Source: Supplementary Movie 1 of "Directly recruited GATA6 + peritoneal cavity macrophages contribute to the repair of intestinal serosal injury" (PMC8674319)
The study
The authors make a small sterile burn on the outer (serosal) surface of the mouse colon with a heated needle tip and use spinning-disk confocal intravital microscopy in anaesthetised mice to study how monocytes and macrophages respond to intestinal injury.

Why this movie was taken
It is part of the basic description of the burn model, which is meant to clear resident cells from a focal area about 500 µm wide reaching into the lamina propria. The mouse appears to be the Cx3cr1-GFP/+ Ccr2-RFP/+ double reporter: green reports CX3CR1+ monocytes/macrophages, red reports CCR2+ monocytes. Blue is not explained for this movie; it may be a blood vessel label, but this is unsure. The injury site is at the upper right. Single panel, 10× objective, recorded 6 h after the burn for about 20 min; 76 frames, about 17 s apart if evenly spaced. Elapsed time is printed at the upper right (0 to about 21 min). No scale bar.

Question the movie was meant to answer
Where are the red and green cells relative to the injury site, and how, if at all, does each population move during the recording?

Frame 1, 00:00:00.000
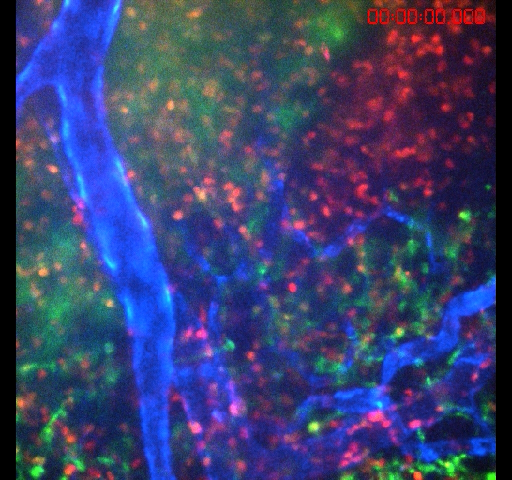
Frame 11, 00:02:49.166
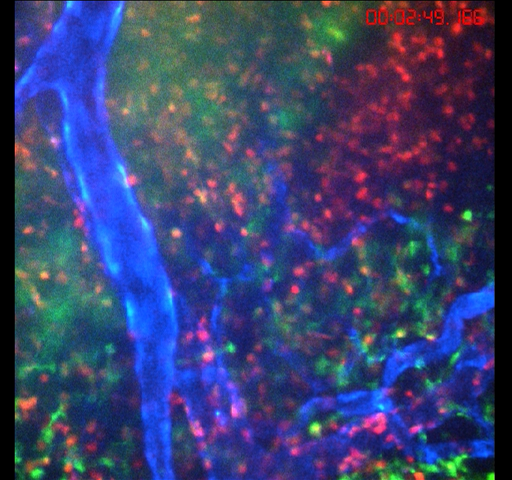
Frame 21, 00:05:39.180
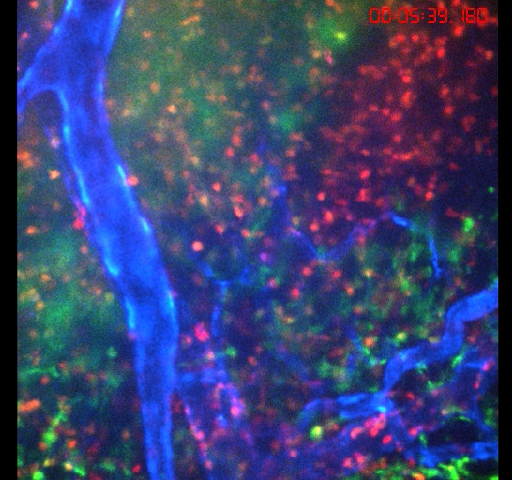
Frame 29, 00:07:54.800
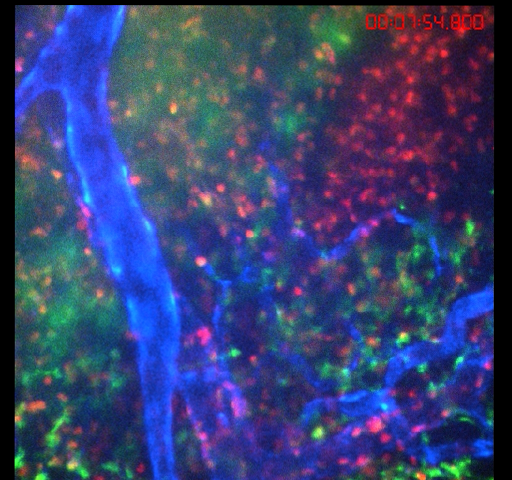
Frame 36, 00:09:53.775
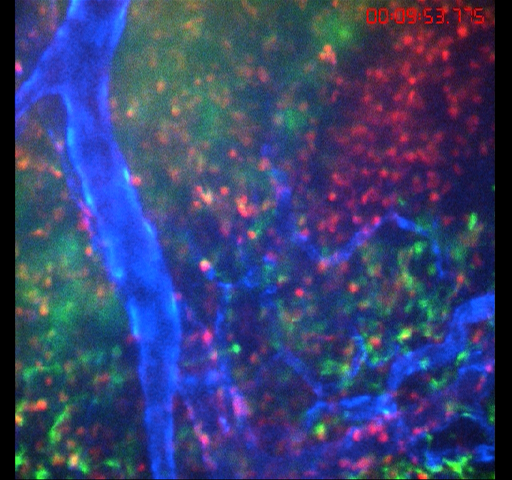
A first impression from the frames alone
CCR2+ monocytes advance inward only within a limited zone around the burn. The followed CCR2-RFP cells near the core creep inward as individuals at differing speeds, while cells farther out show no bias and nearby vessels hardly move (tracking in notes 1 to 8). A cue with a short effective range, or one that only cells already in this zone can sense, would produce this. The bias weakens somewhat in the second half, so at 6 h recruitment may be slow topping-up of an already filled core. The cue is a guess, and mild wound contraction could add to the movement.

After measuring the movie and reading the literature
Monocytes head for a burn only when near
In one movie of mouse colon 6 h after a small burn, 57 of 59 steadily moving CCR2-reporter cells near the damage went toward it, while only 19 of 39 steadily moving cells farther away did, no more than chance.

What cannot be tested comes first: there is one movie, from one animal, in one plane, without sham burn, receptor blockade or a measured gradient. The cause is therefore inferred.

The pattern itself is solid. The burn core at upper right is dark in green and packed with red cells. After removing about 10 px of drift and a residual fit to 439 vessel and green landmarks, I tracked 571 red spots. Mean inward speed is 0.22 px/frame at the core edge, 0.14-0.18 out to 100 px, 0.05 at 125-150 px and zero beyond 150 px.

Counts make it plain. Among cells that move fast and hold their heading, 57 of 59 near the core go inward, against 19 of 39 beyond 150 px, at similar speed (0.42 and 0.36 px/frame). Counting every track gives 131/155 against 91/188. So some far cells do travel; they simply lack direction. Most near cells are slow, so this is no wholesale march.

Vessels beside the core do not move inward, and bright green, red-negative cells hardly do (0.027, n=11; -0.002, n=24). Time reversal, frame scrambling and injected spots clear the tracker. Shifting my hand-drawn outline, the centre or the speed threshold changes nothing, and six sham centres give cosines of -0.27 to 0.24 against 0.81.

Two parts of the first reading fail. Weakening over time is not significant (p=0.35), and a sharp border is not distinguishable from smooth decay, with 14 of 17 still inward at 100-150 px.

A short-range guidance cue is the best explanation (about 60%). The main rival is anatomy: 22 of the 39 far cells lie beside or beyond the large vein. The 17 on the core's side are also undirected (10/17), and the contrast holds in bright and dark surroundings, but 17 is few and depth is unknown.

The paper already plots CCR2+ paths running to the injury and sessile green cells (Fig. 1c,d), draws an MCP-1 gradient (Fig. 8), and shows few RFP cells in injuries of CCR2-deficient mice (Supplementary Fig. 5). It gives no distance dependence in what I opened. Distance-dependent wound bias is known for fly blood cells (PMC4985561); mouse skin-wound monocytes lose direction after entry (PMC4182700). What is left is a mammalian case with a range, about 140-280 µm on an inferred scale.

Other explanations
1. Wound contraction or drift: excluded as the main cause (<3%). Landmarks near the core move at most 0.010 px/frame on average against about 0.2 for cells.
2. Bulk flow or a sliding exudate layer: neighbours within 18 px differ by a median 0.25 px/frame against 0.30 for random pairs, and still cells sit among moving ones. A layer above the vessel plane is not fully excluded in one plane; about 7%.
3. Anatomy, depth or a different cell population sets the limit: about 25%. Against: the 17 far cells on the same side of the vein as the core are also undirected (10/17 inward, cosine 0.03), and the near-far difference holds in green-bright (30/32 vs 13/24) and green-dark (27/27 vs 6/15) surroundings. For: 17 is few, brightness is only a rough proxy for layer, and the fitted range differs between flanks (145 [105, 200] vs 190 [170, 225] px).
4. Tracking artefact: rejected (<2%), checks.
5. Identity: RFP cells are called monocytes by the paper; this movie alone cannot verify it. Red cells with strong green move inward less (0.10, n=48, vs about 0.2; Spearman -0.20, p=0.006), possibly from overlap with static green cells. Red-positive spots in the green channel also move inward (0.122, n=48), as expected of double-positive cells or bleed-through.

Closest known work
Nearest: PMC4985561 (opened in passages; Weavers 2016, Drosophila hemocytes). Same: tracks grouped by distance; cells at 0-100 µm respond first and most, and bias spreads outward. Differs: fly embryo-type blood cell system, minutes to hours after wounding, with attractant modelling. Left as new: the profile for mouse CCR2-RFP cells at 6 h in burned colon, including far cells that are as motile but undirected.
PMC8674319 (source, opened): same movie, inward paths, static green cells, an MCP-1 gradient in the scheme; no distance analysis.
PMC4182700 (opened in passages; Rodero 2014, mouse skin-wound monocytes): directed entry, then loss of straightness and arrest in the wound; no bias by distance in the passages read.
PMC7604347 (opened in passages; zebrafish heart injury): local and distal recruitment; no comparable measure in the passages read.
PMC12254109: abstract opening only, fly wound chemoattractant.
Ten open-access title/abstract searches found no mammalian CCR2+ bias-versus-distance profile around a burn; this is a limited search.

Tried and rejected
Rejected as causes: drift, contraction, mislinking, link distance and track length (near bias 0.143-0.206 px/frame), bright-only selection (131 near 0.162 +- 0.018; 131 far -0.006 +- 0.011), core outline and centre, speed threshold, sham centres.
Claims dropped: weakening in the second half (p=0.35); a sharp border; "slow topping-up of a filled core" as a finding, since core counts are nearly flat (83.7 to 86.6 per frame) but crowding and fading detection (far counts 265 to 228) make them weak.

